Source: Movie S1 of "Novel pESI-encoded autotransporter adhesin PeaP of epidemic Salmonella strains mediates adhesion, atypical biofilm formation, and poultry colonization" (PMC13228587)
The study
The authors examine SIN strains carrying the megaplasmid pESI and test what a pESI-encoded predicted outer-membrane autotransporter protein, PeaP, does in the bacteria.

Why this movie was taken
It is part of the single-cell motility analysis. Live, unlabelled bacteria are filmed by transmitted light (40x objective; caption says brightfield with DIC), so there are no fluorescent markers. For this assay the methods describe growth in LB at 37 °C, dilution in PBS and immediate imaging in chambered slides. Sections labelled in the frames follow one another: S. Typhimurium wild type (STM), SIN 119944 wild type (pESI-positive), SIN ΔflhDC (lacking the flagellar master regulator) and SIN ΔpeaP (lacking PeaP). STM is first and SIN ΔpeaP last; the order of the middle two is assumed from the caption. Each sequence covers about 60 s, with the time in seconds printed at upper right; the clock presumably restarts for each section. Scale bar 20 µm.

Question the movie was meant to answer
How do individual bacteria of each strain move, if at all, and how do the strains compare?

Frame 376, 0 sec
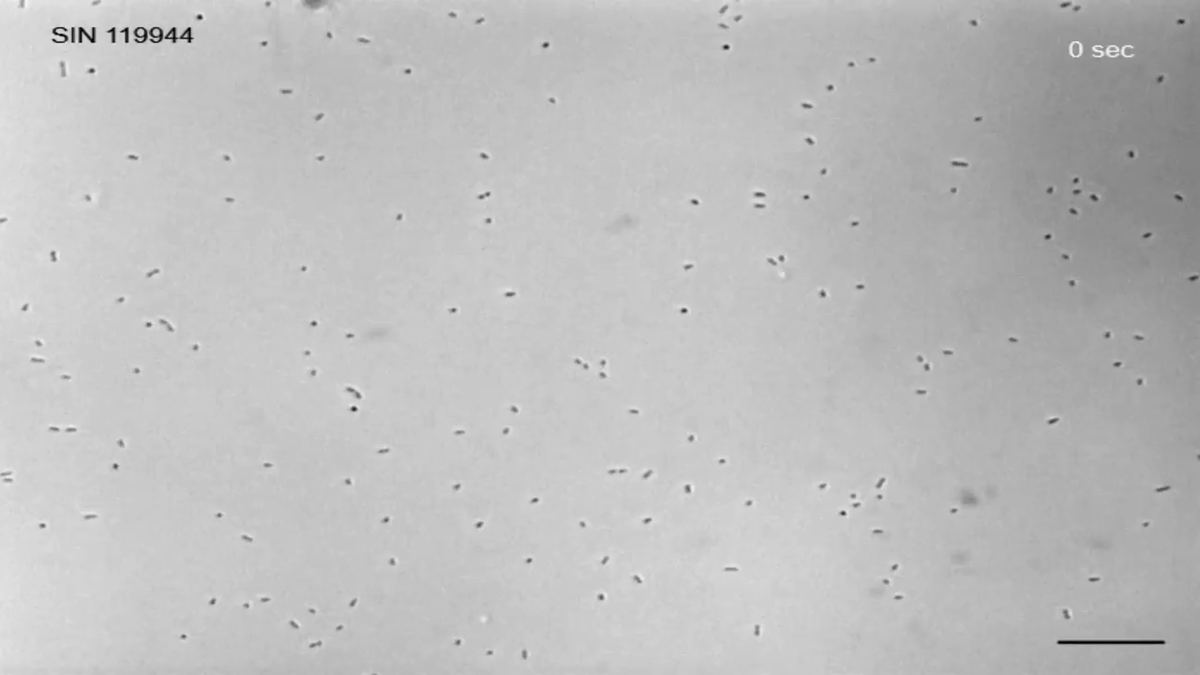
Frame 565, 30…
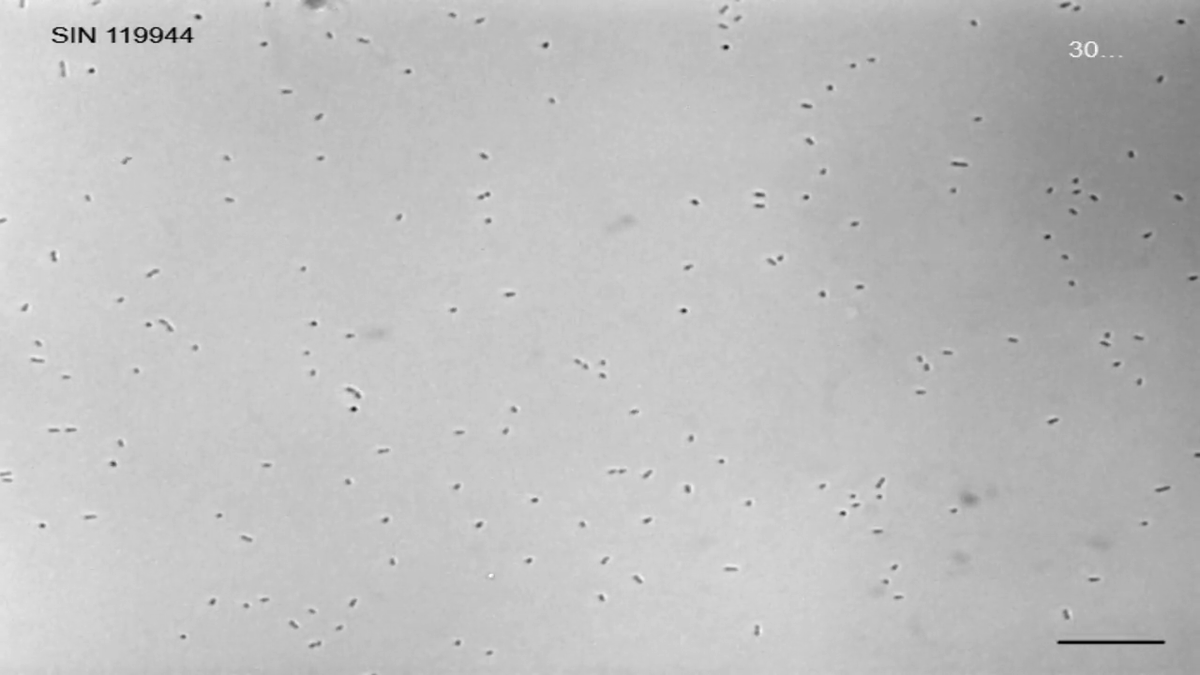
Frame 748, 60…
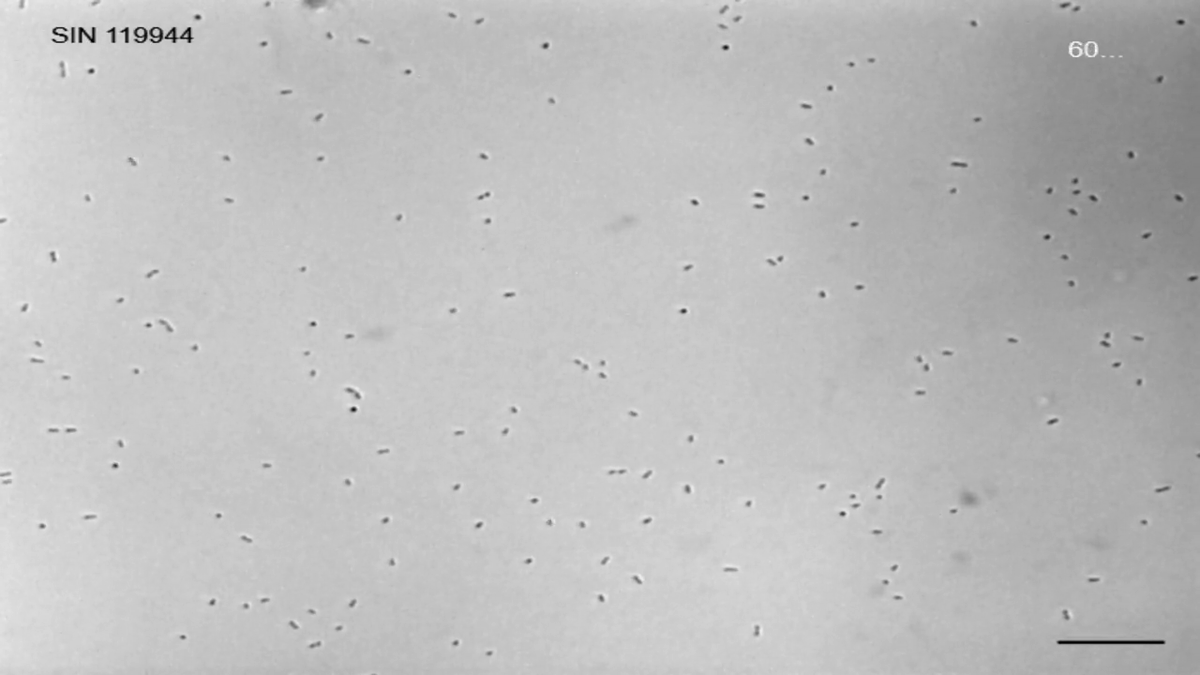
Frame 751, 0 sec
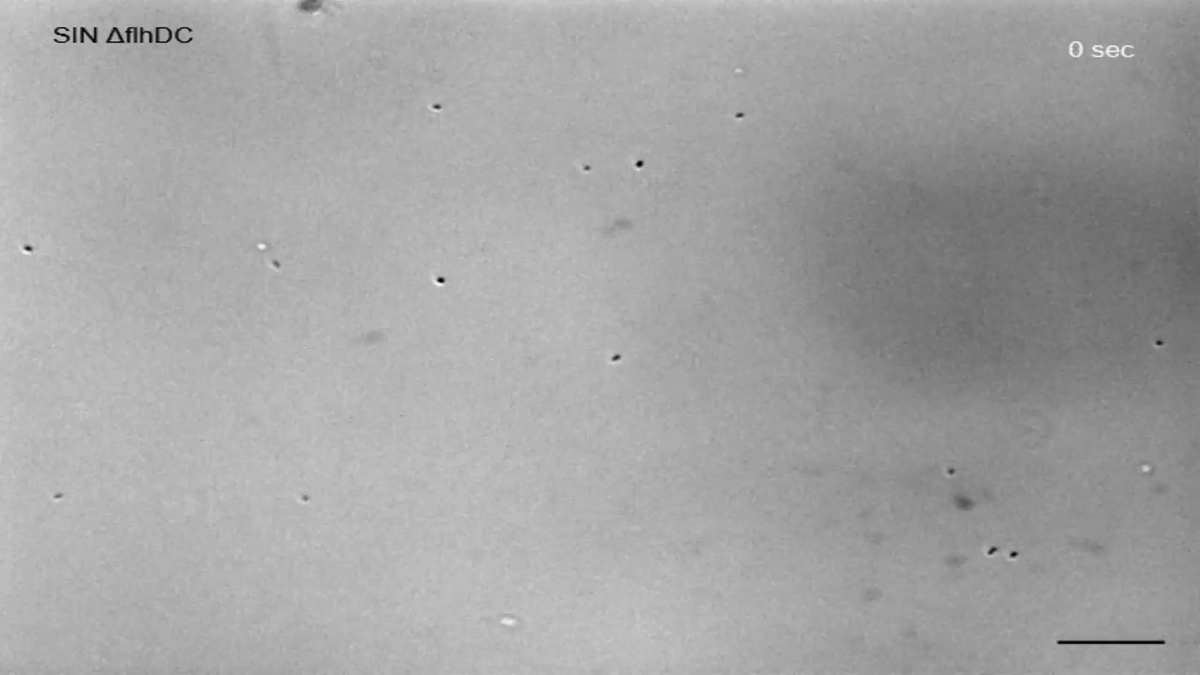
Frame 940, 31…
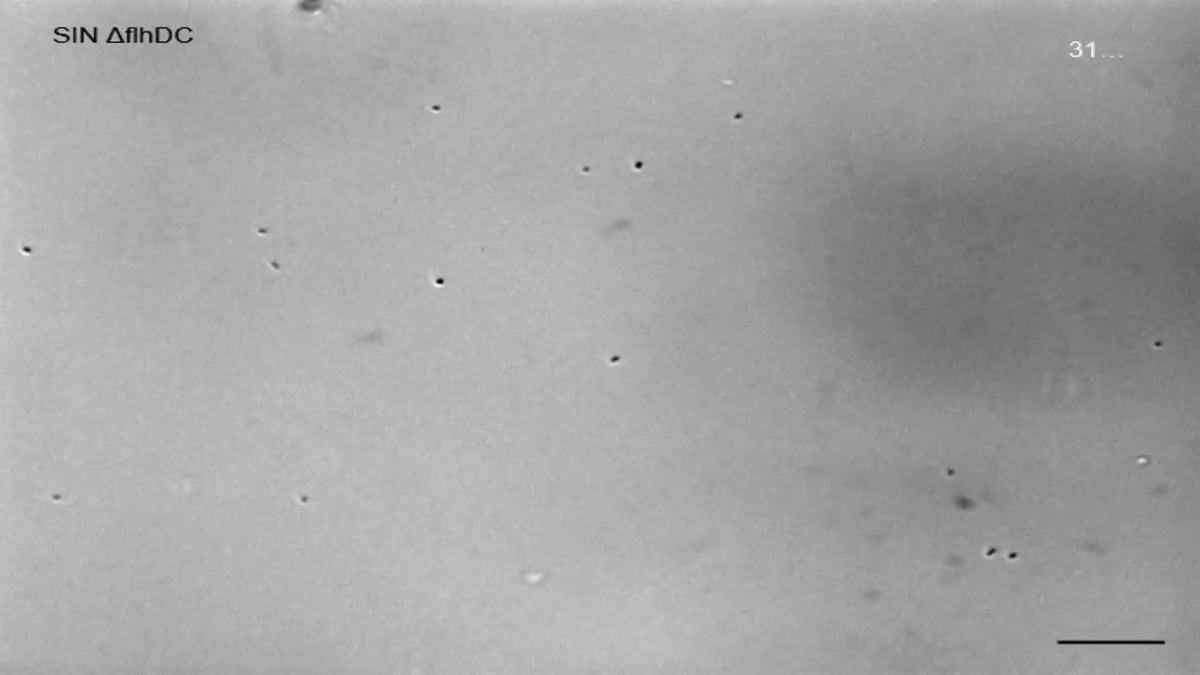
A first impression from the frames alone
Losing PeaP goes with a change in how many cells swim, not in how fast they swim. Seen: about 157 of some 160 parent cells hold position for the minute, while about 45 of 80 ΔpeaP cells are held and about 36 are free at any moment. The parent's few swimmers (about 18-28 µm/s) are no slower than ΔpeaP swimmers (median about 19 µm/s). Inference: PeaP would act on the switch between attached and free states, as a surface adhesin or a brake on motility, and not on motor output. The parent field also has twice the cells, so settling, focal depth or glass could produce the same split.

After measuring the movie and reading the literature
Losing PeaP frees stuck cells to swim
In one film of each strain, almost every parent Salmonella Infantis cell stays stuck in place for the minute, whereas without the surface protein PeaP about 40% of visible cells are free; the parent's few swimmers are not slow, and the source paper already reports this and explains it by PeaP holding cells on the surface.

What this movie cannot test comes first. It has one field per strain, no complemented strain and no label for PeaP or flagella, so cause and motor state are not seen here.

What is seen is clear. Salmonella Infantis with pESI stays on the surface: 162-168 cells hold position for the minute and 1.4 dark cells per frame are free, 2.5 when out-of-focus cells are counted. Without PeaP 46-52 are held and 32.6 are free, almost the same number free as in S. Typhimurium. That is a 23-fold change in free cells between fields that differ twofold in visible cells. Drift is at most 0.1 px, and held cells are equally sharp in both fields, so focus does not explain it. No held parent cell left between 10-s windows; ΔpeaP had 8 departures and 9 arrivals.

The parent's swimmers are few but not slow. A measure without linking puts them at 20-25 µm/s against 18-20 in ΔpeaP. Of 10 straight passes in the parent, 8 run at 17.5-27.0 µm/s; shuffled frames give 0-3 passes and ΔflhDC none. The four longest passes are faster than the ΔpeaP median of 19.5. I do not trust that difference, since the number is small and a cell may be counted twice. So 'no slower' is supported and 'the same' is not shown.

The simplest account is an adhesin that overpowers swimming. The paper reports it: it states that the small motile fraction of the parent swims in the normal range, plots fractions and velocities (Figs 2 and 6), shows some PeaP-positive cells with flagella, and shows that antiserum to PeaP cuts adhesion 6.4-fold. The cells were loaded at the same optical density. Its Discussion says adhesion stops flagellar and Brownian movement. Rescue by complementation is shown for biofilm, not for motility.

Three things sit less well. The paper's plotted parent velocities are significantly different and mostly 4-8 µm/s; ΔflhDC has the same cloud, so I infer diffusing cells above the 4 µm/s cut. The plotted 95% motile for ΔpeaP exceeds the roughly 40% free at one instant here; counting tracks over a minute would raise it. And flow cytometry scores only 9-21% of parent cells as PeaP-positive (Figs 6E, S3B) although nearly all visible cells are stuck, which weakens the idea that PeaP-poor cells are the swimmers. None of these changes the paper's main conclusion.

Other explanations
1. Density, settling or focal depth as the main cause (about 4%). For: one field each, twice the visible cells in the parent, settling time before filming not stated. Against: equal focus; 2.5 v 35.3 free with out-of-focus cells counted; both strains loaded at OD 0.1 and the washed assay agrees.
2. PeaP as a brake on flagellar expression or rotation (about 6%). For: clustered cells often lack flagellin label; held cells are very still. Against: parent swimmers are not slow; some PeaP-positive single cells are flagellated; antiserum reduces adhesion.
3. The parent's swimmers are PeaP-poor cells, so their speed says nothing about PeaP-bearing ones (about 15-25%, compatible with the main account). For: uneven staining in flow. Against: only 9-21% score positive while nearly all visible cells are held, so flow positivity does not predict who is stuck. Note that free cells deep in the well are not seen, so 'nearly all' means visible ones.
4. Tracking artefact (<2%): shuffled frames give no tracks of >=5 points and ΔflhDC gives no passes.

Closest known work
PMC13228587 (source, opened): same result, same explanation, with replicates, flagellin co-staining and antiserum block. Left as new: only that the low-speed parent cloud is probably diffusion.
PMC9927257 (opened at passages; Salmonella adhesins and motility on lettuce): same theme of adhesins and motility; says autotransporters MisL, ShdA, SadA are not expressed in laboratory culture; nothing on an adhesin stopping swimmers on glass in the passages read.
PMC13404209 (opened by word search; pESI and biofilm): no match for motility, PeaP, swim or autotransporter.
PMC3032545 (abstract only; LapA, Pseudomonas fluorescens): attachment set by keeping or losing an outer-membrane adhesin; other species.
PMC6759568 (abstract only): separate tracking of bulk and surface cells in Pseudomonas, the method that would settle depth.

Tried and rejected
Drift. Repeated frames. Linking errors. Hidden out-of-focus swimmers. Focus difference. Settling within the minute: ΔpeaP free cells 34 to 31 by quarter, held count flat. A higher speed for parent swimmers: seen on 4-8 passes, not trusted because of few, possibly repeated cells and a cut chosen afterwards. Jitter as a readout of motor rotation: inconclusive at 0.48 s and unequal contrast. Literature: eight searches found no closer paper.

